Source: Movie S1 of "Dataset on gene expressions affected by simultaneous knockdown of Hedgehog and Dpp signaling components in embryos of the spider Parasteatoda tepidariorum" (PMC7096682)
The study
The authors injected a mated female spider with a mixture of double-stranded RNAs against Pt-ptc (patched, Hedgehog pathway) and Pt-dpp (decapentaplegic, Dpp/BMP pathway), so that her offspring develop with both genes knocked down (parental RNAi). They compared transcript levels in these and untreated embryos by microarray.

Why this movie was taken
To record the outward development of double-knockdown embryos from the same egg sac that supplied RNA for the microarray; embryos were lysed for RNA at about 00:07:20 on this clock. Several whole embryos are viewed side by side, four largely in view and two cut off at the right edge; all are labelled as double RNAi, with no untreated embryo labelled. No fluorescent marker is described. The lower-right clock reads day:h:min from the start of recording (late stage 4) and runs from 00:00:00 to 02:05:10. There are about 323 distinct frames, so roughly 10 min apart (inferred). No scale is given.

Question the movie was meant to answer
How do the shape and surface appearance of embryos change over about two days when both genes are knocked down?

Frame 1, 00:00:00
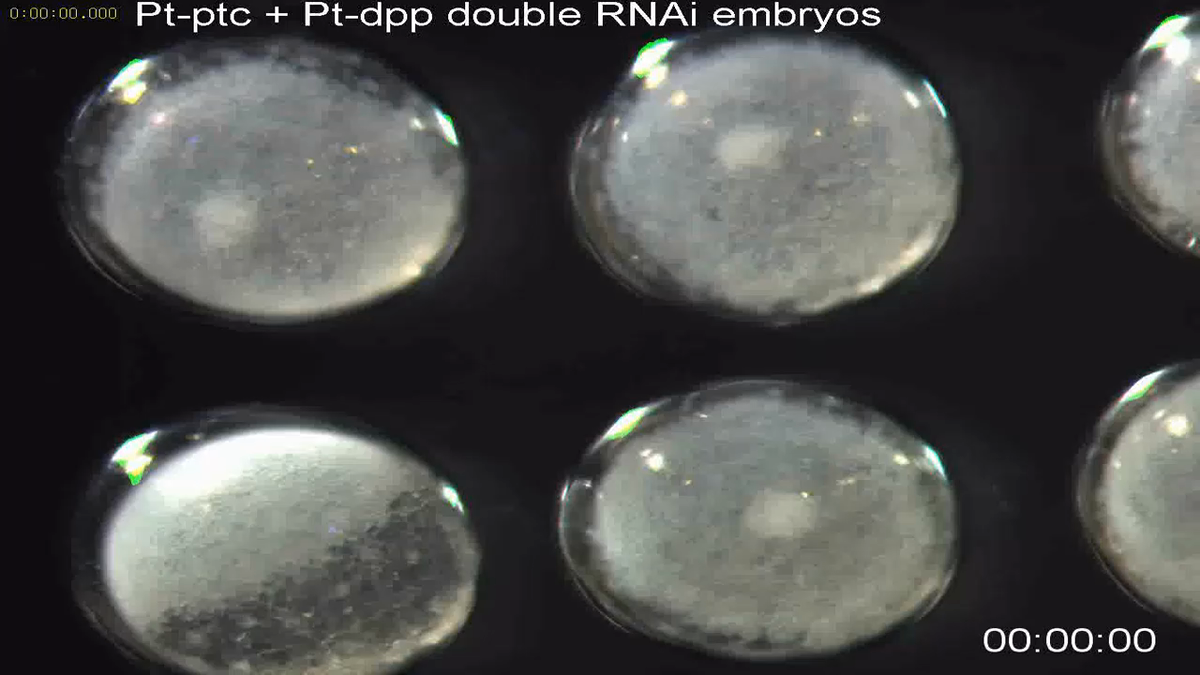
Each egg carries a germ disc, a sheet of small cells on one side of the yolk that will build the spider's body. At its centre, cells that have moved inside form the primary thickening, which includes the future cumulus. Work on normal embryos shows that cumulus mesenchymal cells carry Dpp from the centre to the disc rim, where Dpp tells the overlying ectoderm to become dorsal and extraembryonic, turning radial symmetry into bilateral. Hedgehog, made at the rim, patterns the disc from its edge (future head) to its centre (future tail). Its receptor Patched restrains the pathway and is needed for cumulus migration. Knocking down both therefore asks how a disc develops without the dorsal signal and with Hedgehog signalling probably deregulated.

The embryos look at late stage 4, with discs already assembled. Three discs seen face-on have a compact pale spot, the primary thickening, where clustered cells scatter more light. The spot in the upper-left embryo lies off the middle of the visible face, probably because the egg is tilted, so one frame cannot show migration. The lower-left embryo, seen from the side, shows its smooth, dense disc meeting the coarse, darker yolk-rich surface. No defect is evident yet; these early steps apparently proceeded despite the double RNAi.

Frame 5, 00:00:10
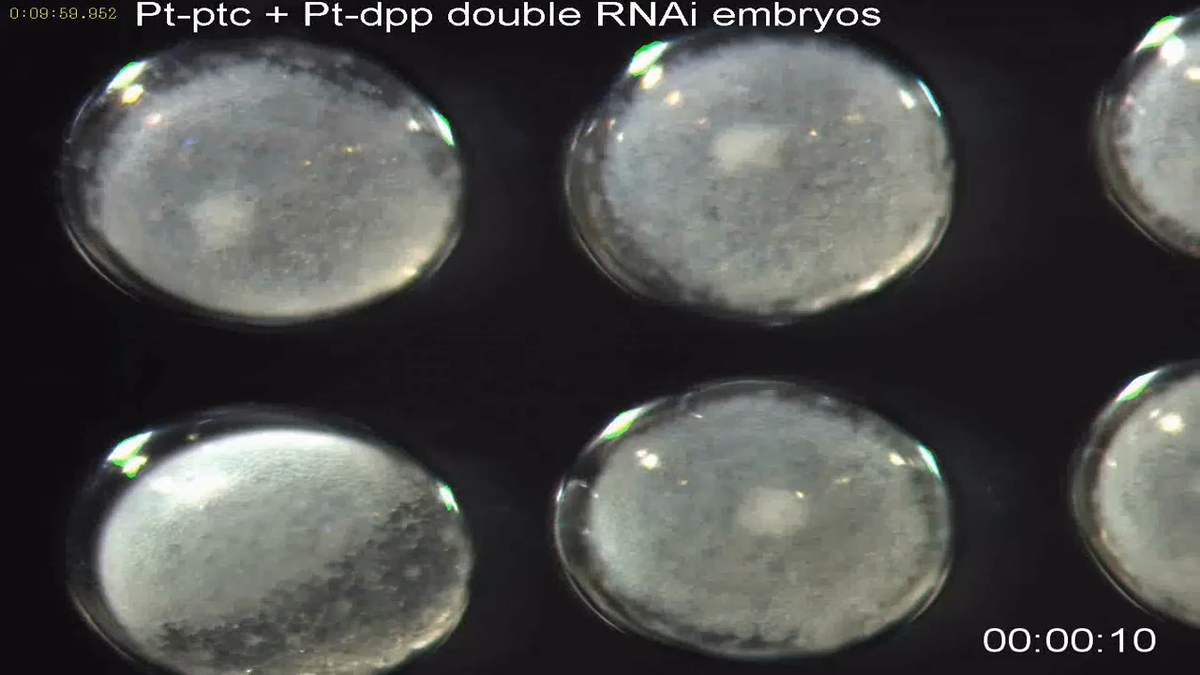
The lower-left embryo is already turning within its egg membrane, bringing its germ disc toward us. In these ten minutes the border between disc and yolk-rich surface sweeps toward the yolk side by roughly a tenth of the body's short diameter, so less coarse surface shows. The sheet could also be spreading, but so quick a shift is more easily explained by the whole body rolling, probably because the heavier yolk is settling downward.

As the disc turns, a distinct pale patch appears within what had been a broad bright area. It is probably this embryo's primary thickening coming into view, although reduced glare would look similar.

In the three face-on embryos the discs do not visibly reorganise: each primary thickening remains a compact cluster in the same place relative to its own disc, and the slight shift shared by the eggs is field drift. This stillness says nothing yet about the knockdown. In normal embryos the cumulus takes hours to travel to the rim, so ten minutes is too short to reveal a block in migration.

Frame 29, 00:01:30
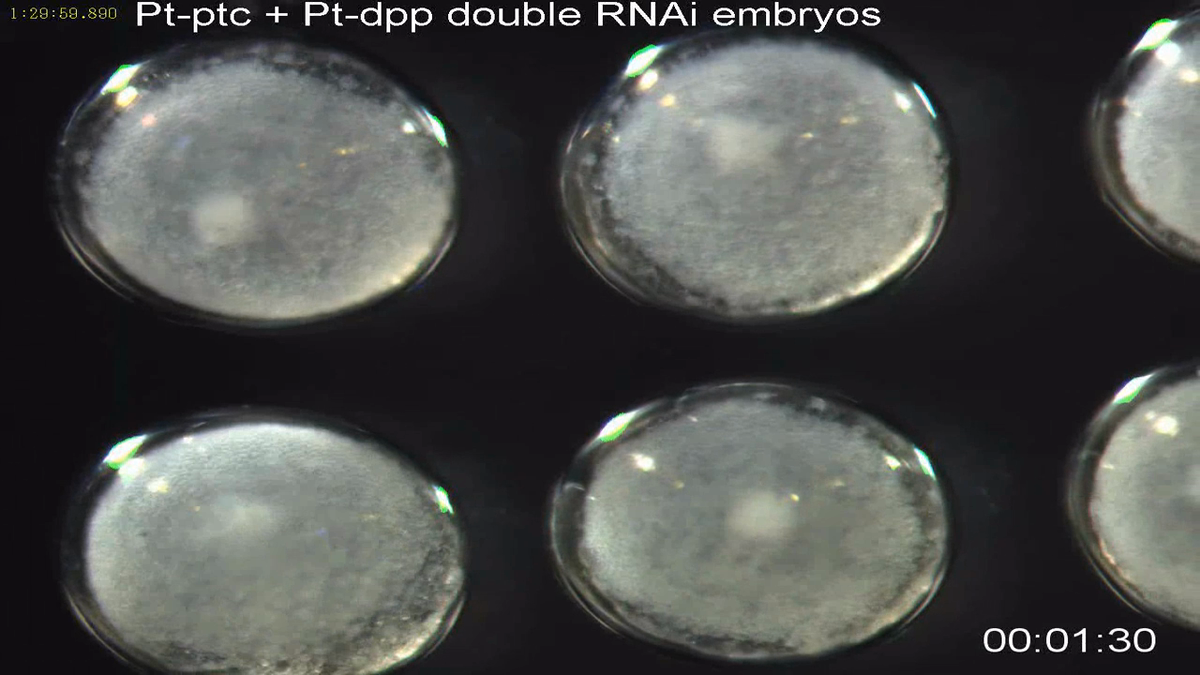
The lower-left embryo keeps turning until its germ disc faces us. The disc border swept toward the yolk side, mostly in the first half hour and then more slowly, leaving only a sliver of coarse yolk exposed. The pale patch moved the same way, toward the middle of the visible face. Border and patch travelling together favour rotation of the whole embryo over active spreading of the sheet, though some spreading could be hidden within it. The yolk is probably denser than the disc side and settles downward. The patch moves with the tissue, so it is very likely this embryo's primary thickening rather than glare.

In the other three embryos the thickening has kept nearly the same place. It looks rounder and crisper at upper left. At upper centre it becomes more diffuse and starts to lengthen toward the nearest disc margin, which could reflect rearranging internal cells or a change in depth. No cumulus has clearly set out for the rim, but it is still too early to call migration blocked.

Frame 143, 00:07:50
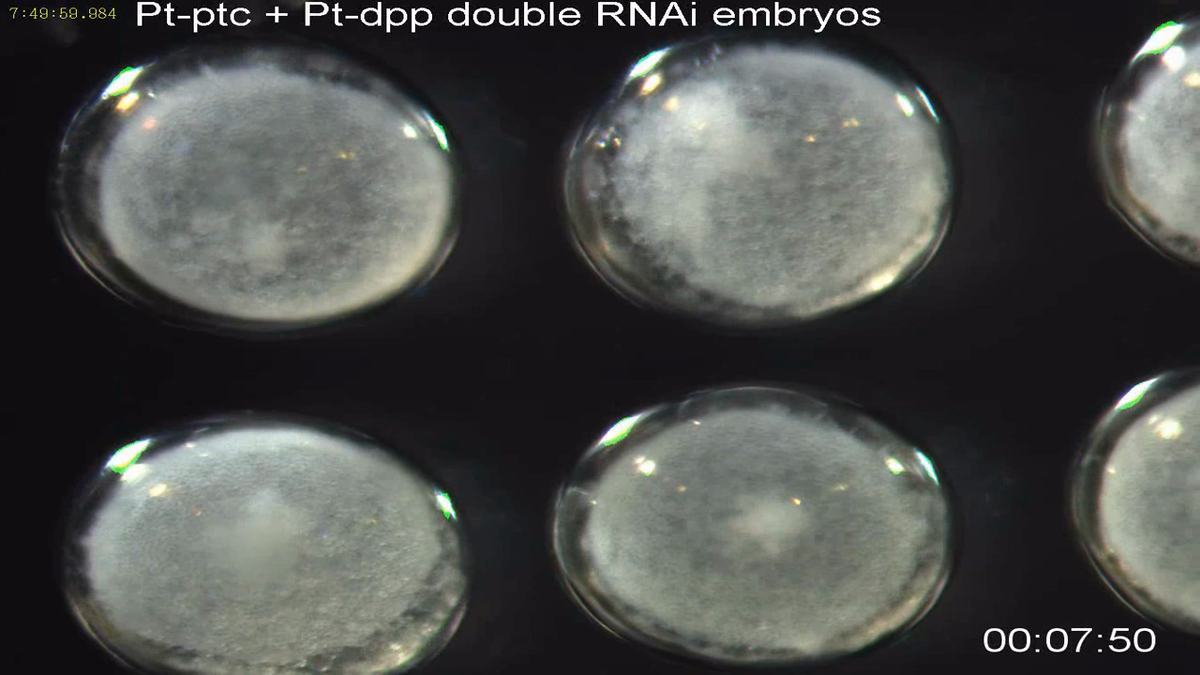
The thickenings are breaking up into a diffuse part that stays at the disc centre and cells that move off toward the rim, at different times in different siblings. The upper-centre embryo goes first: from about 00:01:50 its thickening lengthens toward the nearest margin, pale cells lie close to that margin by about 00:03:30, and they then broaden along it. In the upper-left embryo a compact cluster slides away from a stationary pale remnant from about 00:05:00. The gap between them grows to roughly an eighth of the body's short diameter, so rotation of the egg cannot be the whole cause. The lower-left patch broadens, then a compact tip separates on the side away from the yolk border just before 00:07:50. Only the lower-centre cluster stays central, becoming ragged by the end.

In other work the cumulus stays at the centre after *ptc* knockdown alone (PMC5574703), whereas loss of Dpp leaves its migration unaffected. The off-centre groups could therefore be cumulus cells with some Patched activity left, or other mesoderm and endoderm cells, which normally enter at the disc centre and rim and disperse beneath the sheet (PMC9574639). Surface views cannot separate these. Siblings were lysed at 00:07:20, so the RNA samples this stage, before any gross defect is visible.

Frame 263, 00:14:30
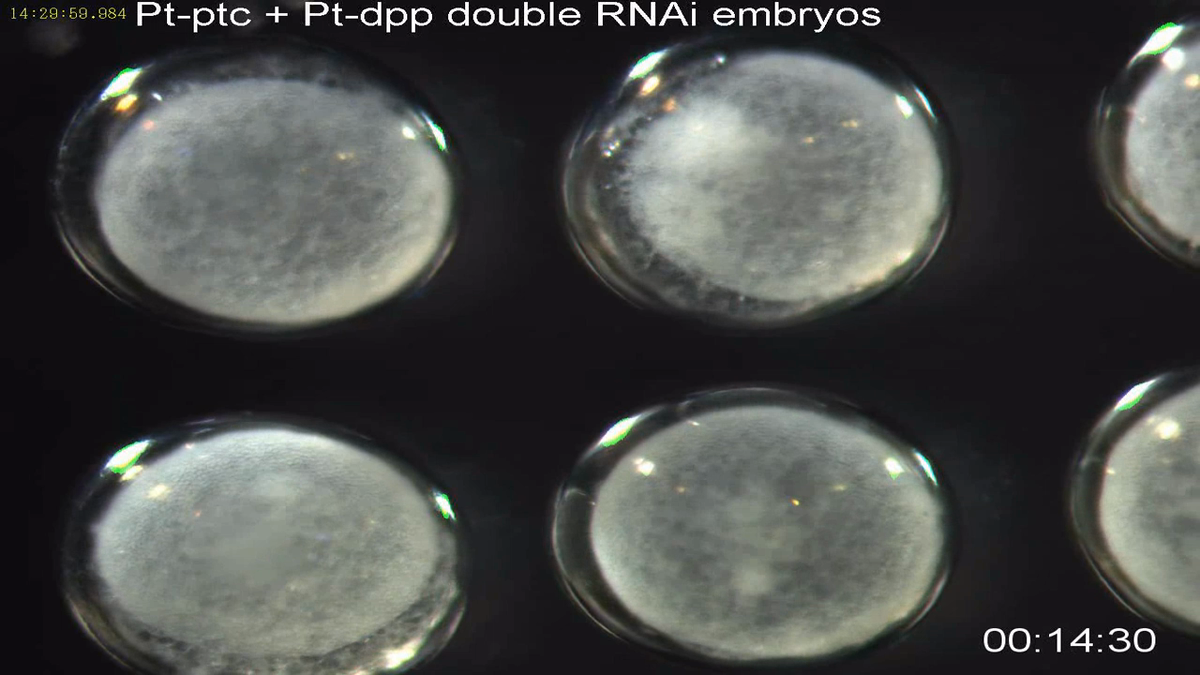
Internal cells keep dispersing, and in both lower embryos a compact subset moves partway to the rim. In the lower-centre embryo a cluster separates from a diffuse central remnant from about 00:09:40 and lies roughly halfway to the visible edge by 00:14:30. The disc border does not move with it, so rotation alone cannot explain the shift. In the lower-left embryo the compact group that split off earlier drifts to a similar distance and then slows, while a faint patch stays behind at the centre. This looks like slow, partial cumulus migration, perhaps because some Patched activity remains, though these may be other mesenchymal cells.

The upper-left cluster moves a little farther, then breaks into scattered patches by about 00:10:00, probably as cells scatter or sink. The upper-centre embryo keeps its broad pale area near the disc margin.

The disc edges sharpen, and more yolk shows beside several of them, suggesting that the sheets are compacting, although tilting may contribute. No sector has visibly opened, either at a rim or at a disc centre, where *ptc* knockdown alone opens the disc (PMC5574703). That fits loss of Dpp signalling, but timing alone could also explain it.

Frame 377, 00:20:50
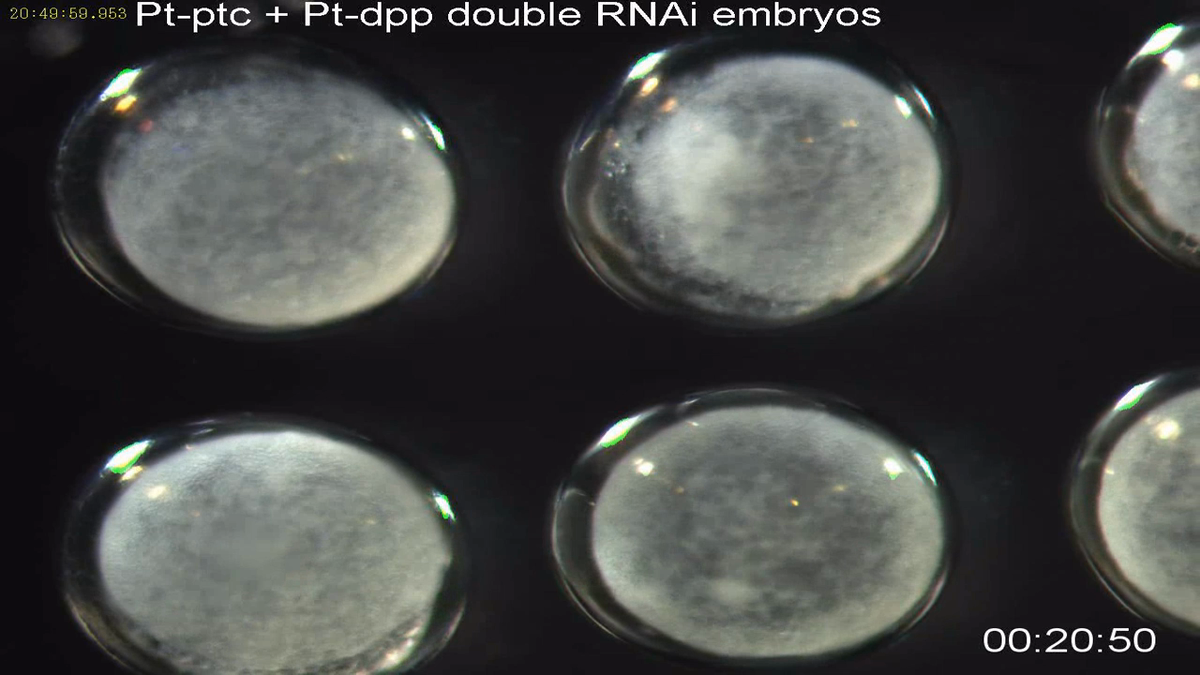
The discs stay closed and roughly rounded while their internal cells continue to redistribute. In the lower-centre embryo the off-centre cluster stays compact and clear, creeping mainly sideways and only slightly outward, still short of the rim, while the diffuse remnant at the disc centre disappears. Its slow, incomplete travel fits weakened cumulus migration, though it could be other mesenchyme. In the lower-left embryo the compact group slows near the disc edge and merges with the pale margin there, and the central patch keeps fading.

The upper-centre embryo keeps its dense pale mass beside the disc margin, and the neighbouring disc border blurs and retreats slightly. The upper-left border also loses its crisp outline. There the whole visible surface slides away from the border, so turning contributes, though marginal cells may be loosening too.

A normal embryo would probably have opened a dorsal field by now and begun becoming a germ band. No such opening is visible on the exposed faces. Nor has any disc opened at its centre, as happens when *ptc* alone is knocked down and Dpp signals from a stranded cumulus (PMC5574703). Both absences make the timing explanation weaker and fit loss of Dpp signalling, although no control is shown.

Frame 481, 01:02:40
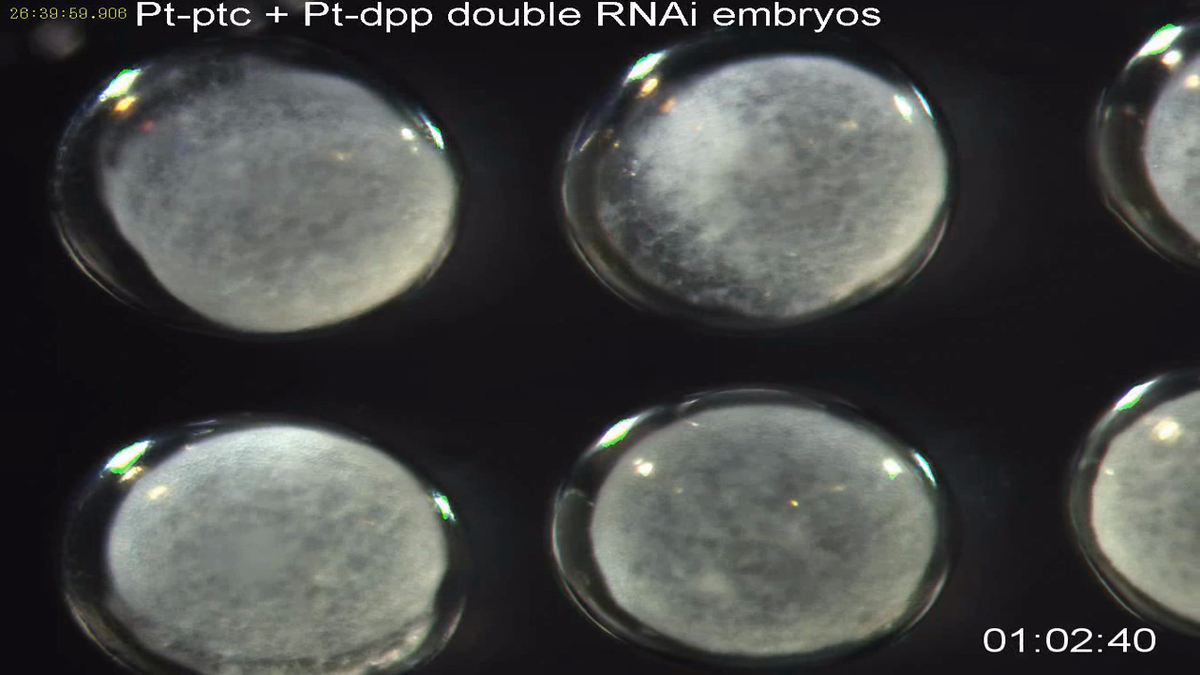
The germ discs are changing shape at their margins, unevenly between siblings. In the upper-centre embryo, the border beside the pale mass gradually retreats and frays, leaving a wider zone of sparse cells over coarse yolk. The visible surface shifts away from this border too, so turning contributes, but the fraying and the loosening of the mass suggest that the tissue itself changes. Marginal cells are probably thinning out or being drawn into the disc. Because a normal dorsal field opens from the rim, residual Dpp signalling could also produce this, so my "no opening" reading is less secure for this embryo.

In the upper-left embryo, coarse yolk appears beyond one edge, and from about 00:23:40 the neighbouring flank flattens away from the egg membrane. This could reflect sheet contraction or shifting yolk, with some tilting.

The two lower embryos change less. The lower-centre cluster grows fainter and keeps drifting sideways, parallel to the rim rather than toward it, so its outward movement has stalled. That disc shows no opening, still consistent with lost Dpp signalling.

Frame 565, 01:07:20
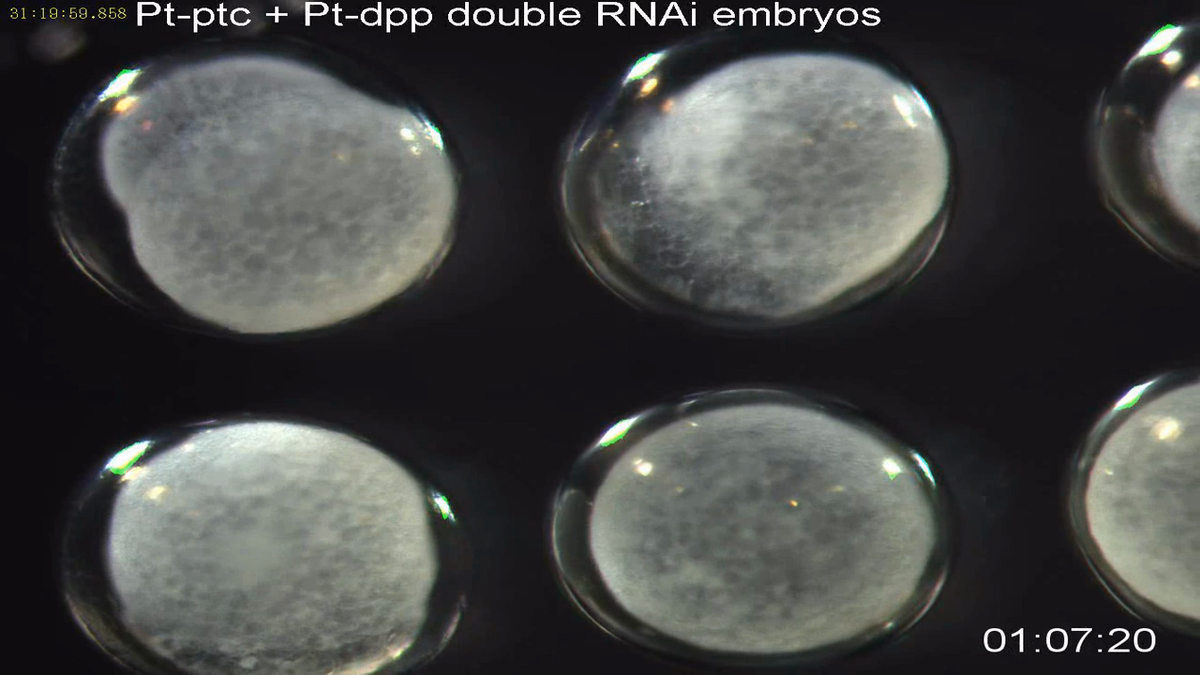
The upper-left embryo's sheet is probably growing over the yolk and starting to squeeze it. The coarse yolk zone beyond its border shrinks and almost vanishes as smooth, pale tissue comes to cover that end, and the surface there moves toward it. The flattened flank becomes a notch from about 01:04:10 and deepens, and a second dip forms on the opposite flank, leaving a smaller lobe beside a larger rounded body. Matching dips suggest a tightening band around the egg, so contraction now looks likelier than tilting alone. Loss of Dpp would explain this. In other spider embryos without the dorsal signal, the tissue stays radially symmetric and either grows right over the yolk or draws out into a tube (PMC5574703). Rolling, local yolk shrinkage or fluid loss could contribute.

The lower-left embryo pulls away from the egg membrane on both flanks near its yolk border, and the pale patch at its disc centre becomes clearer again, perhaps because cells there regroup or the sheet thickens. The upper-centre embryo flattens along one flank while its pale mass persists.

The lower-centre outline stays smooth, and its off-centre cluster fades to a faint patch without reaching the rim. Siblings are either out of step or differently affected.

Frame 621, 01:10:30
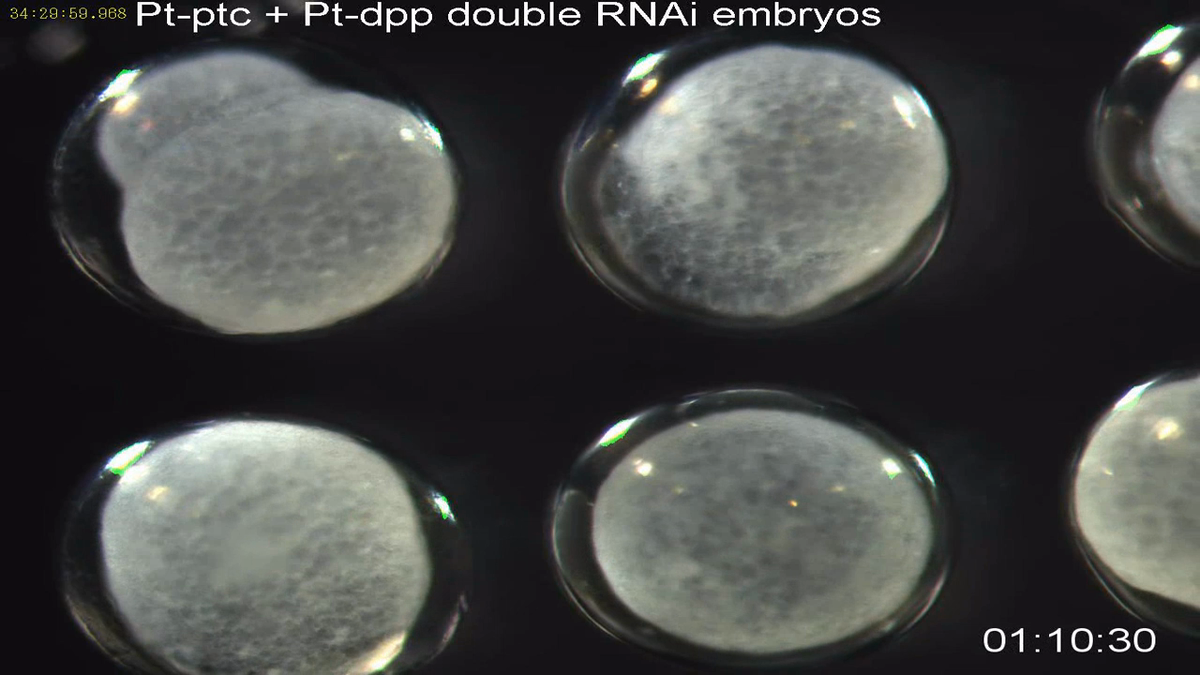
The upper-left embryo is now pinched all the way across its visible face. The two flank notches deepen steadily and join in a curved furrow, and the smaller lobe bulges out beyond it. A continuous crease makes a tightening ring of tissue likelier than local yolk shrinkage or fluid loss. Probably the embryonic sheet, still a closed ring without Dpp-dependent dorsal tissue, contracts or extends around the yolk and squeezes it in two. The ring's far side is hidden. The smaller lobe lies where coarse yolk was exposed but now looks smooth and fine-grained, so it is probably the yolk side newly covered by the sheet. That would put it at the rim, or head, end, where *ptc*-knockdown embryos form a tube (PMC5574703), though the two structures may not be the same.

The upper-centre embryo draws its sparse, yolk-rich flank away from the egg membrane while its pale mass stays beside that margin. This fits contraction, but no furrow crosses it.

In the lower-left embryo, the crisp disc border dissolves into a broad zone where coarse granules show through paler tissue. The sheet may be spreading over the yolk or thinning, though the whole embryo also turns slightly. The lower-centre embryo stays smooth and unconstricted, so siblings still differ in timing or severity.

